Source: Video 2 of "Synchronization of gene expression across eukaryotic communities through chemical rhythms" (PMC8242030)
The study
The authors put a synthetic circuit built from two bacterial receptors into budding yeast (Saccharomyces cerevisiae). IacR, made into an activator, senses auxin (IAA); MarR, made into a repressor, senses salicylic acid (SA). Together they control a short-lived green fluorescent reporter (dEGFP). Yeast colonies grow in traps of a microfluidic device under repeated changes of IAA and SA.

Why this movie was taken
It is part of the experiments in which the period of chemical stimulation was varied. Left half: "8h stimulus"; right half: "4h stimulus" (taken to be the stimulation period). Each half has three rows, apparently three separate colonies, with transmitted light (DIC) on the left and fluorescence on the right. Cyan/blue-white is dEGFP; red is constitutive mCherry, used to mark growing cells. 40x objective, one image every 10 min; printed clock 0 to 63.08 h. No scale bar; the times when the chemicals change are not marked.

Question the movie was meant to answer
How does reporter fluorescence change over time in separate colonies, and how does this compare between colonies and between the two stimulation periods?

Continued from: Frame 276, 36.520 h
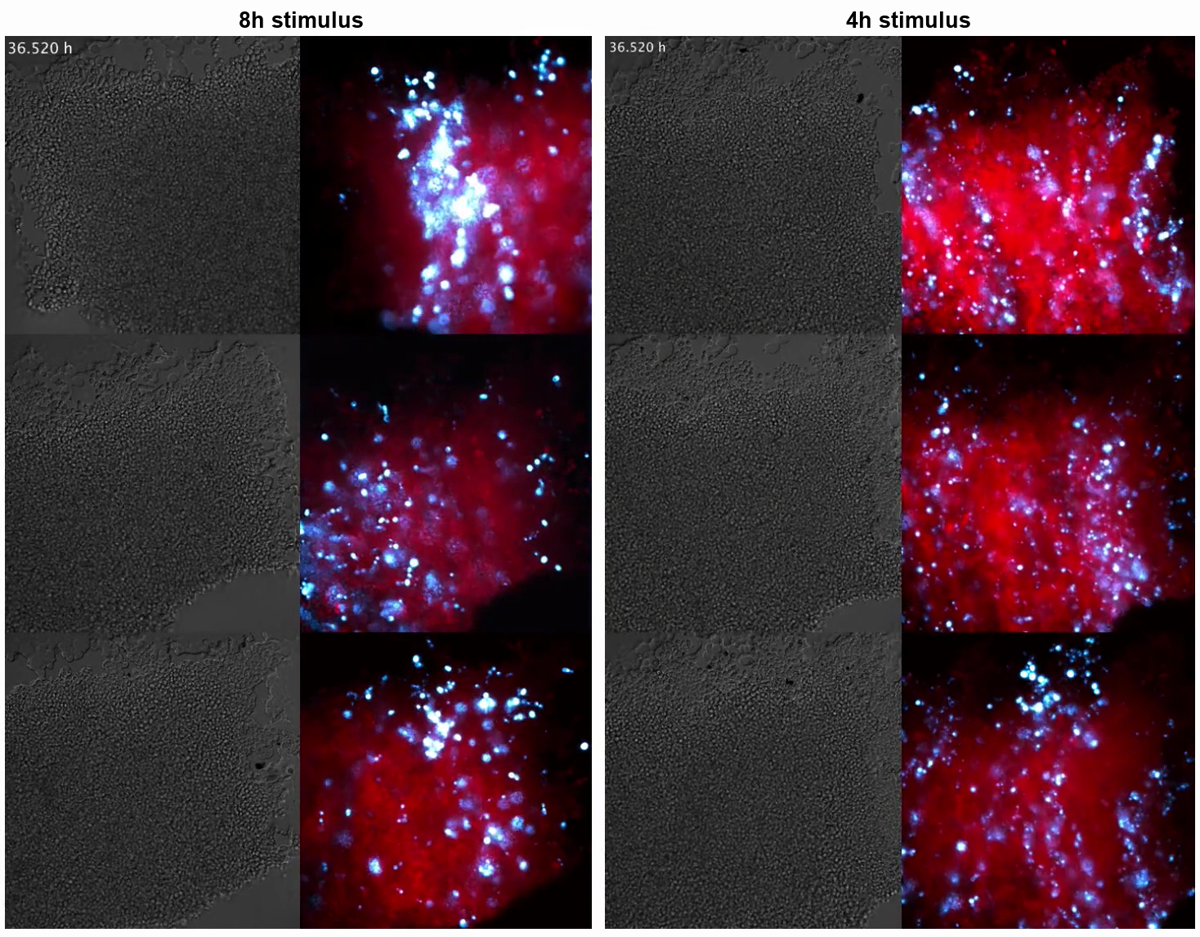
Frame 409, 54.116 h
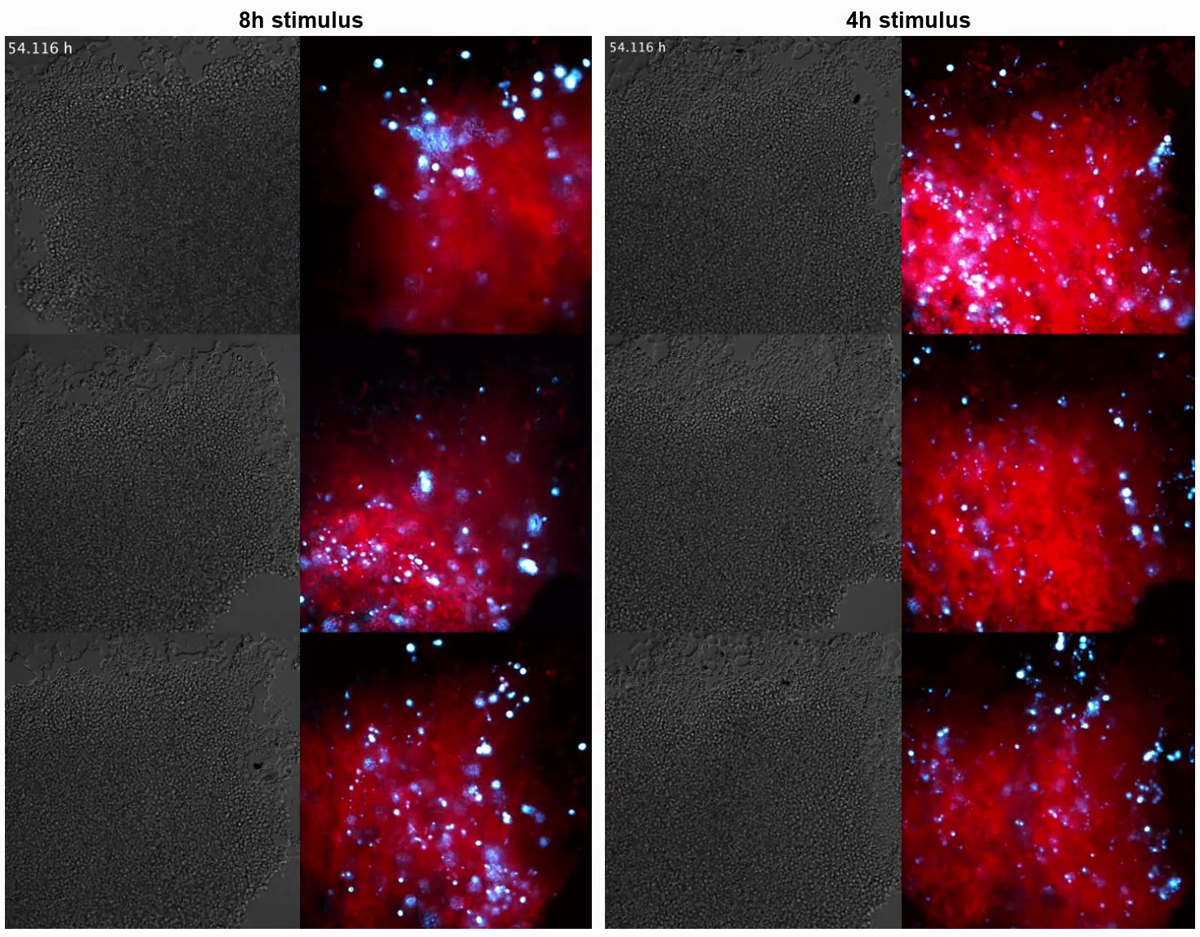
The circuit still reverses after more than two days: the 8 h colonies complete two pulses, brightest near 41.0 and 49.9 h with a trough near 45.8 h, and lose most dEGFP by 54.1 h. The 4 h colonies fire four, near 38.1, 42.6, 47.1 and 51.7 h, dimming between. These timings still fit cycles of about 4.4 and 8.9 h, supporting a stable external drive. The pulses are shrinking, however: from 41.0 to 49.9 h the top and middle 8 h colonies lose about a third of their peak dEGFP, and in the middle 4 h colony the peak halves from 38.1 to 51.7 h, although mCherry stays strong.

This frame is nearly phase-matched to 36.5 h, so the remaining differences probably reflect population change. In the top 8 h colony, the responder band still fires at the peak, but its interior now shuts down more completely, leaving dEGFP mainly near the ragged margin. In the middle 8 h and top 4 h colonies, dEGFP persists as clustered points within mCherry-rich areas, perhaps new lineages or unusually high expressers. Colony outlines change little overall, so continued division is probably balanced by cell loss while lineages turn over.

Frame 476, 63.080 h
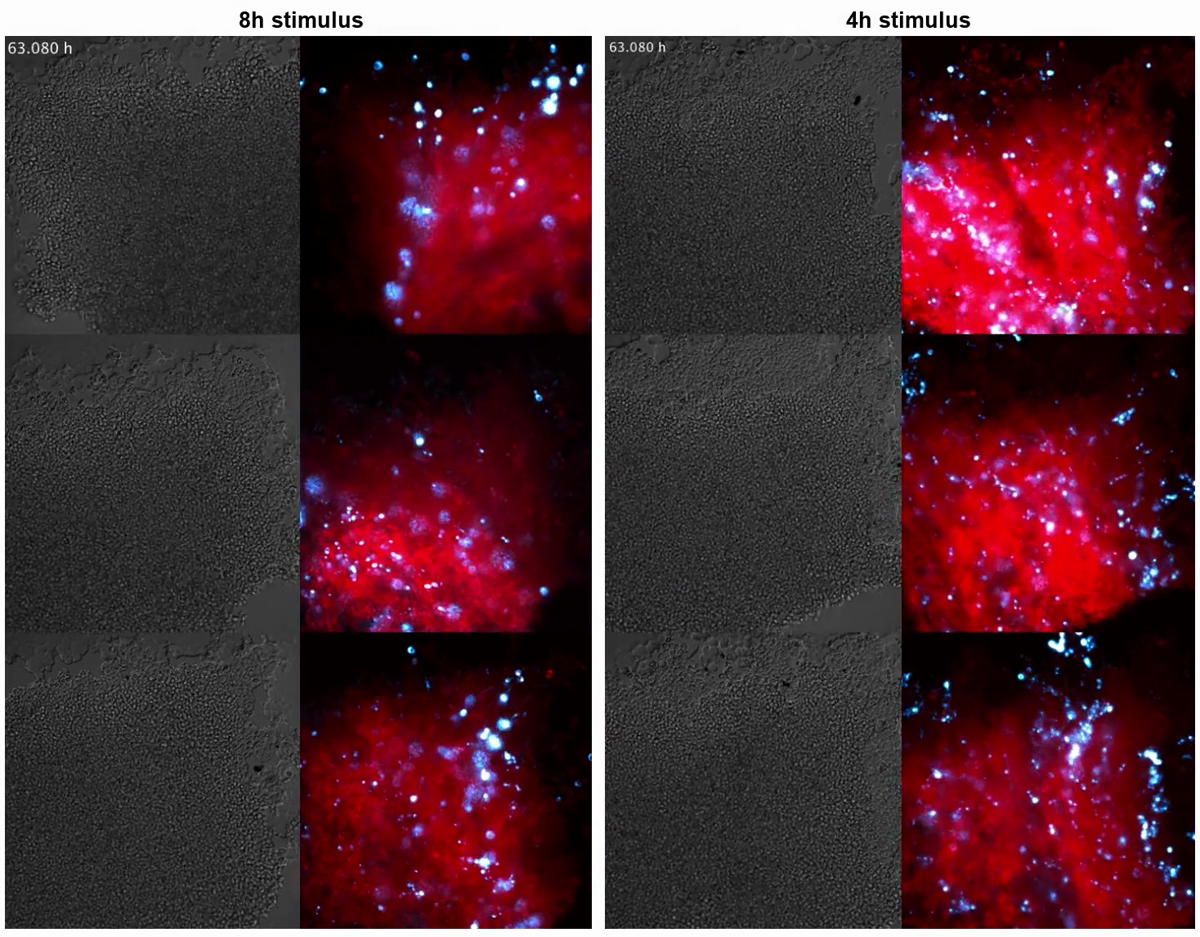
The circuit still tracks both rhythms at the end, but with weaker pulses. The 8 h colonies relight by 55.6 h, are brightest near 59.0 h and fade toward a new trough by 63.1 h, while the 4 h colonies are bright near 56.0 and 60.6 h and dim around 58.6 and 63.1 h. All three colonies in each group keep this order, about 9 h and 4.5 h apart, so promoter switching and dEGFP turnover still work after two and a half days. Peak dEGFP is now about a third of its early maximum in most colonies, while mCherry remains strong, so the growing population responds less strongly or in fewer cells.

In the top 8 h colony, the responder band fires again but thinner and dimmer, then narrows during shutdown to a few clusters along the dim flank. That flank is packed with singly resolved cells and has been weak in mCherry from the start, so it probably holds fewer stacked cells than the interior rather than cells that lost expression. In the middle 8 h colony, the outer zone cycles while scattered points in the mCherry-rich core stay lit, suggesting poorly repressed cells or slow reporter clearance.

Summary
The circuit turns a chemical rhythm into dEGFP pulses in dividing yeast. In later work with this receptor pair, auxin inhibits the activator IacR and salicylate inhibits the repressor MarR [PMC9711524], so the permissive medium is probably salicylic acid without auxin; the movie does not show which chemical was present. All six colonies begin almost off and first switch on at about 0.7-1 h. The 4 h colonies peak near 3 h and are fading at 4.15 h, while the 8 h colonies rise until about 6 h. Both groups then cycle until 63 h. The 8 h colonies fire seven pulses, peaking near 6, 14, 23, 32, 41, 50 and 59 h; the 4 h colonies fire fourteen, from about 3 to 60.6 h. Transcript carry-over and reporter maturation probably delay each fall, until degradation and dilution win. Pulse height declines over the run while mCherry does not. Colonies nearly fill the traps by about 19 h, and files of bright cells are then carried toward the open edge as growth continues.

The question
In every colony dEGFP rises and falls repeatedly, and the three colonies in each group peak nearly together, which supports a common external cue. The groups diverge after about 3 h and move oppositely by 6.5 h. The 4 h colonies pulse twice as often, about every 4.45 h against 8.9 h, and each pulse is shorter (about 2 h against 4-5 h at half height near 32-34 h), but not always weaker. Both intervals are about 11% above nominal by the same factor, so the drive or the printed clock probably runs long and the circuit is not falling behind. Shutdown is incomplete at 18.9 h but deeper at 36.5 and 63.1 h in the 8 h colonies. Amplitude and responding fraction differ among colonies, and displayed peak dEGFP falls two- to four-fold from its early maximum in all six; saturation makes that an underestimate where it occurs. Exact lag and fidelity remain unresolved because switches are unmarked, some signal saturates, and there is no unstimulated control.

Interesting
1. Responders form streaks along the growth flow. In the top 8 h colony they shrink, at matched peaks, from a broad mass (14-23 h) to a band (32-41 h) to a thin remnant (59 h), as pulses weaken in all six colonies. Responsiveness may be inherited and poor responders may displace good ones; adaptation or light stress could also lower the response. Sure of the decline, unsure of cause. Test by tracking lineages, then recovering dim cells for re-induction and sequencing.

2. mCherry, compared in dEGFP-poor areas at the start and at later troughs, rises about 1.5- to 4-fold between 0 and 63.1 h, strongest in interiors. Cells may pile deeper (a related device has traps about 7 µm high, room for more than one layer [PMC9711524]), or slow growth may let stable protein accumulate; if so, dEGFP dilution also changes. Sure of the rise, unsure why. Test with confocal sections, division-rate tracking and an unstimulated colony.

3. Some marginal cells stay dEGFP-bright through troughs, especially in the bottom 4 h colony, where the margin keeps about half its peak signal at 31.7 h and the interior about a quarter. They may be stressed, non-dividing or dead, clearing reporter poorly, or may escape repression; other cells in the same zone still pulse. Fairly sure they persist. Test with a viability dye, dEGFP decay after blocking translation, and reporter mRNA imaging.

